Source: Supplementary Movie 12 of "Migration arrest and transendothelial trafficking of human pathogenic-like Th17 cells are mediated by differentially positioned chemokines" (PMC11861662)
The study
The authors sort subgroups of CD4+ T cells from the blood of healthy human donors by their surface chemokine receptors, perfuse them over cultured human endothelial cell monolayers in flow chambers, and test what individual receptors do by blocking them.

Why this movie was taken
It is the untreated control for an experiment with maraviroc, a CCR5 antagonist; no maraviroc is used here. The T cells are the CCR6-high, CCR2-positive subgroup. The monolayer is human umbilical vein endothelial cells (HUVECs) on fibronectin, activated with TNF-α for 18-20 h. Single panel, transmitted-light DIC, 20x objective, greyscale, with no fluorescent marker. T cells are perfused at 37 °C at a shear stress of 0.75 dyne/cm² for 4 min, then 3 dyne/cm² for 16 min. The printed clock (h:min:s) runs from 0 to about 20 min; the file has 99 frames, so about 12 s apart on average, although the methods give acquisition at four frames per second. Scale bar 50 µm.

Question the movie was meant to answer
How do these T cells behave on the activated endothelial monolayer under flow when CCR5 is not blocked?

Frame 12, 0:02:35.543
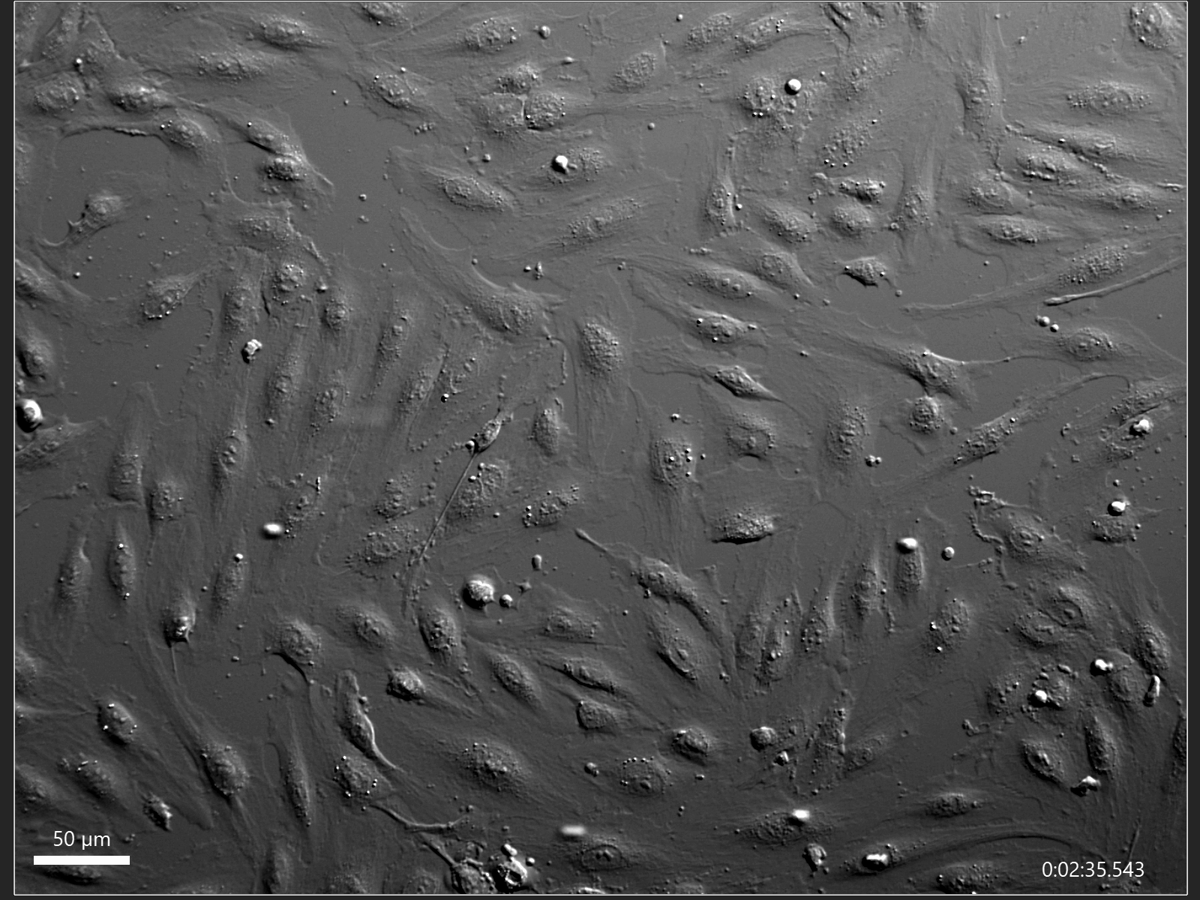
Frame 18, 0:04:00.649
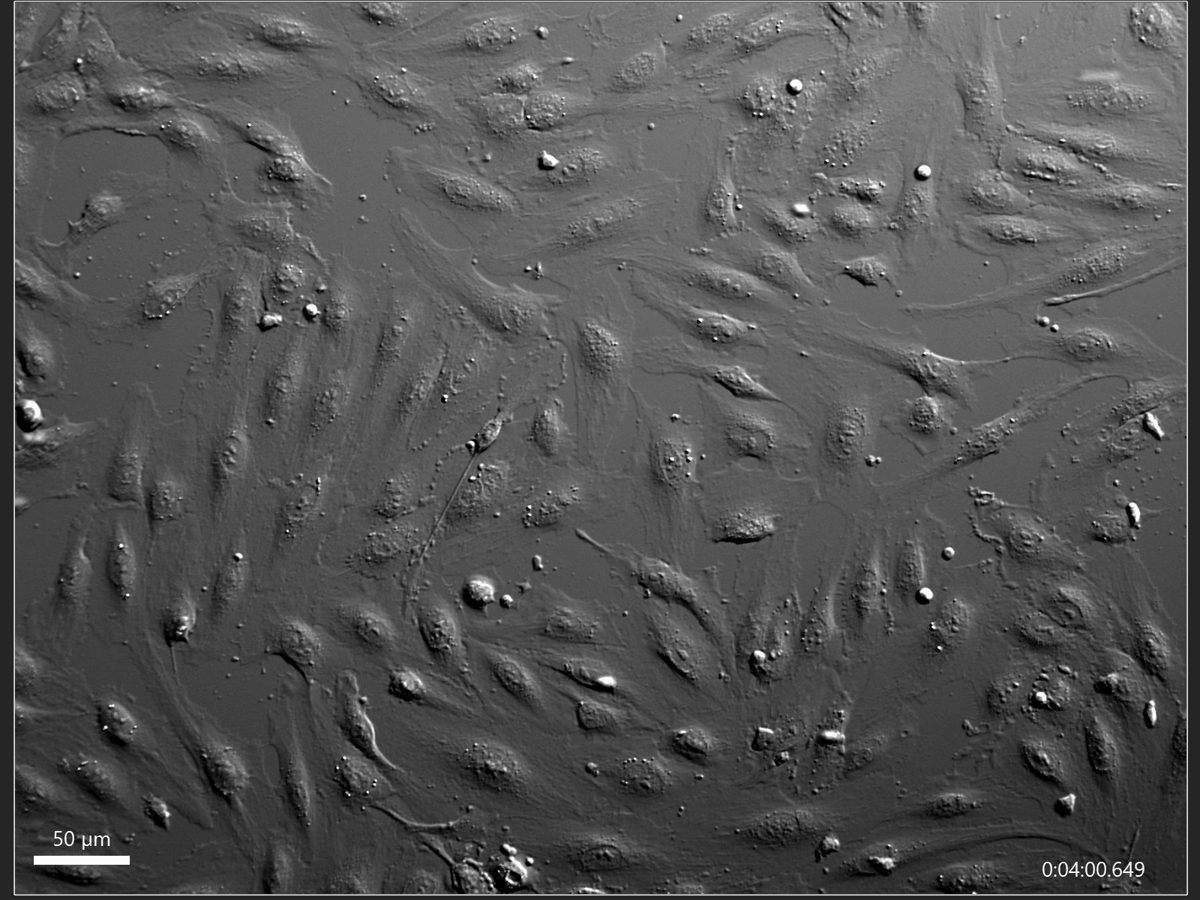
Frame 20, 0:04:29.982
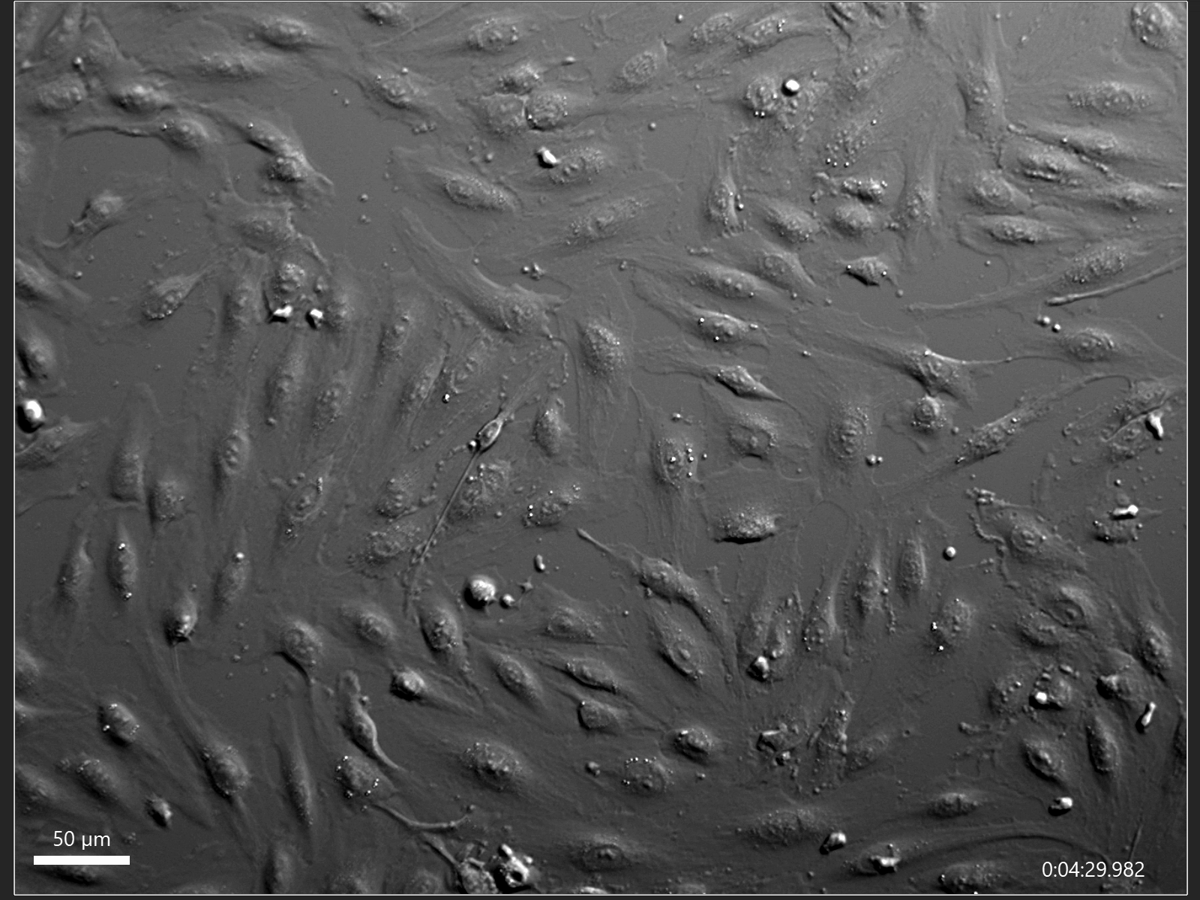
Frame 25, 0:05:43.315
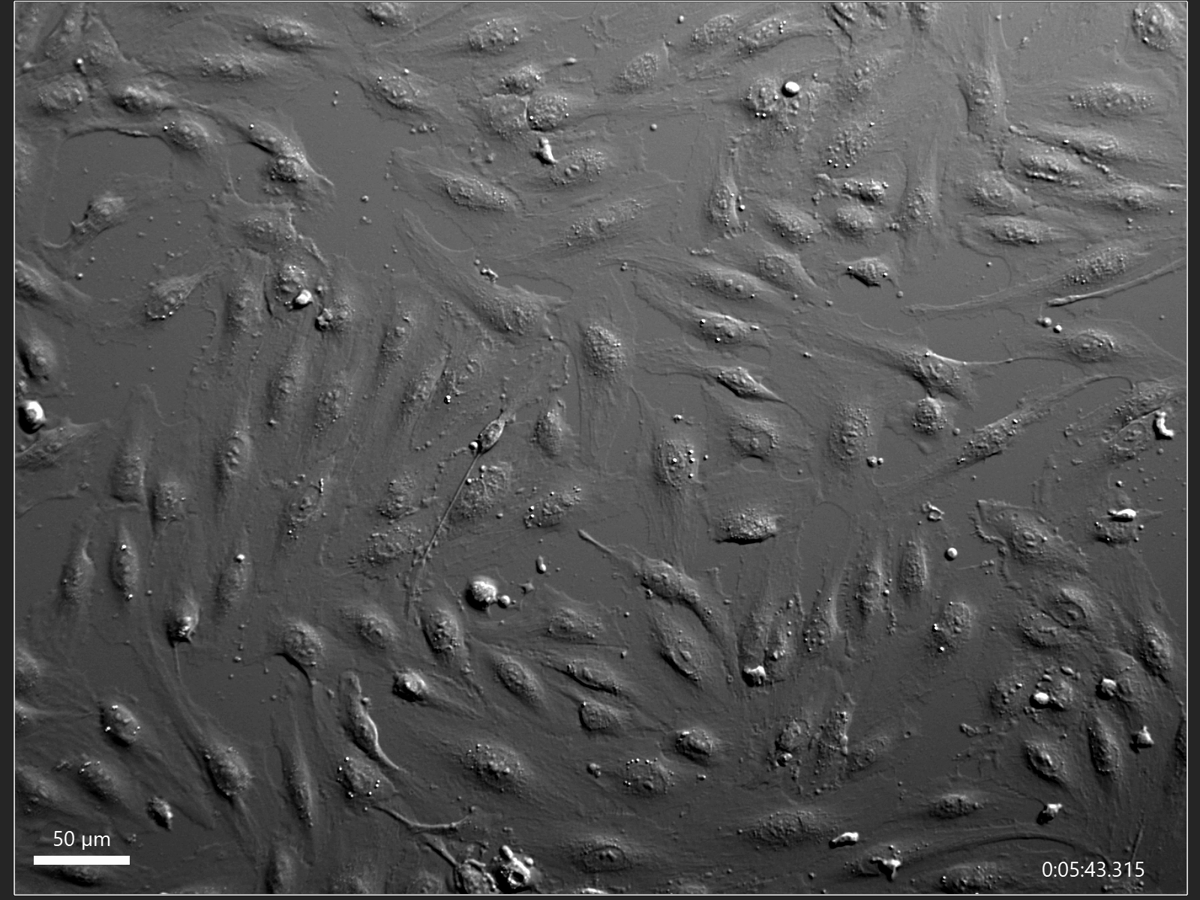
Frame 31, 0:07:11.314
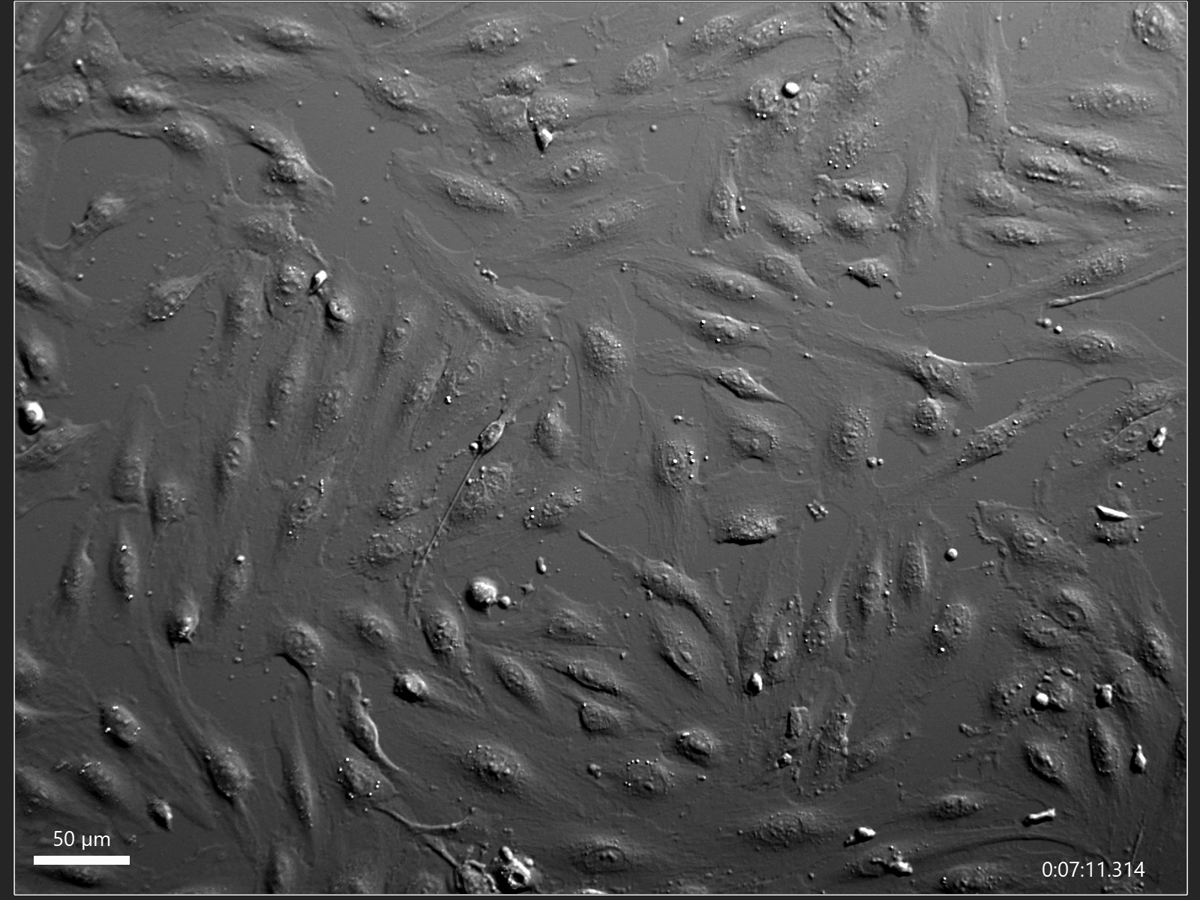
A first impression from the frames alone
T cells hold firmly through the shear step while round, then polarise 8-12 min after arrest. Seen: both cells stay bright and round through the step to 3 dyne/cm2, while neighbours polarise within about 30 s to a few minutes. One becomes lobed after about 11:44, the other between about 13:13 and 13:42, and both then migrate. Known: chemokine signals can trigger integrin arrest and polarisation through partly different pathways. Inference: shear-resistant arrest and polarisation may have separate thresholds, and the late switch could reflect local chemokine build-up, slow integration of a weak signal, or a second receptor. If CCR5 acts after arrest, this delay could be the step maraviroc changes. Alternatives are a slow or damaged cell, or chance with only two cells.

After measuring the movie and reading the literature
Two T cells change shape after ten-minute pauses
Two of eleven scored T cells sat round or nearly round and almost still on the vessel-lining cells for 10 to 12 minutes under flow and then changed shape within a minute or two; in one of them this was most likely the cell slipping beneath the lining rather than starting to crawl on top, and in the other it is undecided.

What could not be tested comes first: there is no marker that places a T cell above or below the endothelium, no full-rate recording, and my measurement failed on the CCR2-blocked movie. Mechanism is therefore untested.

The first reader's observation holds for 2 of 11 scored cells. Cell B (upper field) arrives in frame 8 and cell A (lower right) in frame 7. Both persist through the rise in shear and change only 11.6-11.8 min (B) and about 10 min (A) after arrest. B is round; A is compact but never a clean circle. The other nine kept a round shape for five frames or fewer, about 70 s, and an automatic tracker singles out the same two.

The meaning differs from the first reading in at least one cell. B's dome shrinks, then the cell becomes flat and about 70% larger in place while its mean contrast halves. The authors score stepwise darkening as passage beneath the endothelium. Four neighbours lose relief in the same way, two of them at an endothelial nucleus, and a cell in untreated Movie 5 shows a shrinking dome beside a spreading sheet. B most likely crossed near its arrest site. Against this, B's very bright pixels did not decrease at the switch and its contrast partly recovered later. A dulls at frames 51-56 but brightens again, so crossing and polarisation on the surface are about equally likely for it.

Pauses of 3-6 min followed by flattening occur in Movie 13 with maraviroc and in untreated Movie 5; pauses of 10 min ending in a switch were found in none of five other movies. Round time looked longer with maraviroc (medians 14 and 4 frames, p = 0.047), but this is one unblinded pair, and the longest completed pauses are in the untreated movie. It supports no claim about CCR5.

The paper counts arrest and crossing and shows that CCR2 is needed only for crossing; Fig. 4d plots this experiment. I found no timing of single cells in the passages read. A 2018 paper with the same assay already timed arrest to crawling and to crossing cell by cell in MAIT cells, and maraviroc did not change arrest to crawling. A 2016 title on stalling instead of crawling could not be opened.

The finding is real but ordinary in kind: two slow cells in a broad distribution, at least one probably a late crossing. What is left as new is the pause itself in this subgroup, in two cells.

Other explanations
1. Delayed polarisation on top of the endothelium, as the first reader wrote: 0.45 for A, 0.12 for B. For: lobes, later migration, A's re-brightening. Against: shrinking dome and halved contrast in B.
2. Slow signal integration, local chemokine build-up or a second receptor (CCR2) sets the delay: compatible with either reading, untested; about 0.2. The paper finds CCR2 block nearly abolishes TEM without changing arrest, which makes CCR2 plausible but says nothing about these two cells.
3. Slow or damaged cells: damaged under 0.05, since both later migrate; a merely slow tail of one distribution is what I favour and cannot be told from a distinct class with 2 cells.
4. Cell replacement, splice or focus artefact: under 0.03.
5. Maraviroc acts on this step: round time was longer in Movie 13 (median 14 v 4 frames, n = 10 and 11, p = 0.047). One unblinded movie pair, different image shear direction and monolayer, cells not independent, one censored cell. Against: the longest completed pauses are in the untreated movie (42 and 49 frames), and untreated Movie 5 also has multi-minute round phases. No drug claim is made.

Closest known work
Nearest: PMC5869018 (eLife 2018, MAIT cells; opened by passages, a check, figures not viewed). Same chamber assay on TNF-activated HUVECs with the same blockers. It measures, cell by cell, arrest to TEM, arrest to crawling, and crawling to TEM; maraviroc lengthened only crawling to TEM, not arrest to crawling, which speaks against the first reader's idea that CCR5 sets the arrest-to-polarisation delay, at least in those cells. Differs: CD8alpha+ MAIT and conventional cells, 5 dyn/cm2. Left as new: only that 2 of 11 CD4+ CCR6high CCR2+ cells paused 10-12 min while round.
PMC8121105 (J Cell Sci 2021; opened by passages): CD4 T cells on mouse brain endothelium usually arrest, polarise and crawl before crossing; high ICAM-1 prohibits crawling and favours transcellular crossing. It cites Rudolph et al. 2016 (PMC5113696, post-arrest stalling rather than crawling, by title); could not be opened.
PMC8347346 (opened by passages): no comparable timing found.
PMC11861662: the source.

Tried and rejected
Template tracking as a general dwell-time measure: finds A and B but also debris and flattened cells. The Movie 12 template failed on Movie 15, so the most useful comparison, CCR2 block, is missing. Background-subtracted area for A failed by merging with endothelial texture. Saturated-pixel count did not mark the switch in B. Replacement, splice and drift were checked and rejected. The maraviroc/control difference is nominally significant but not accepted as a drug effect.

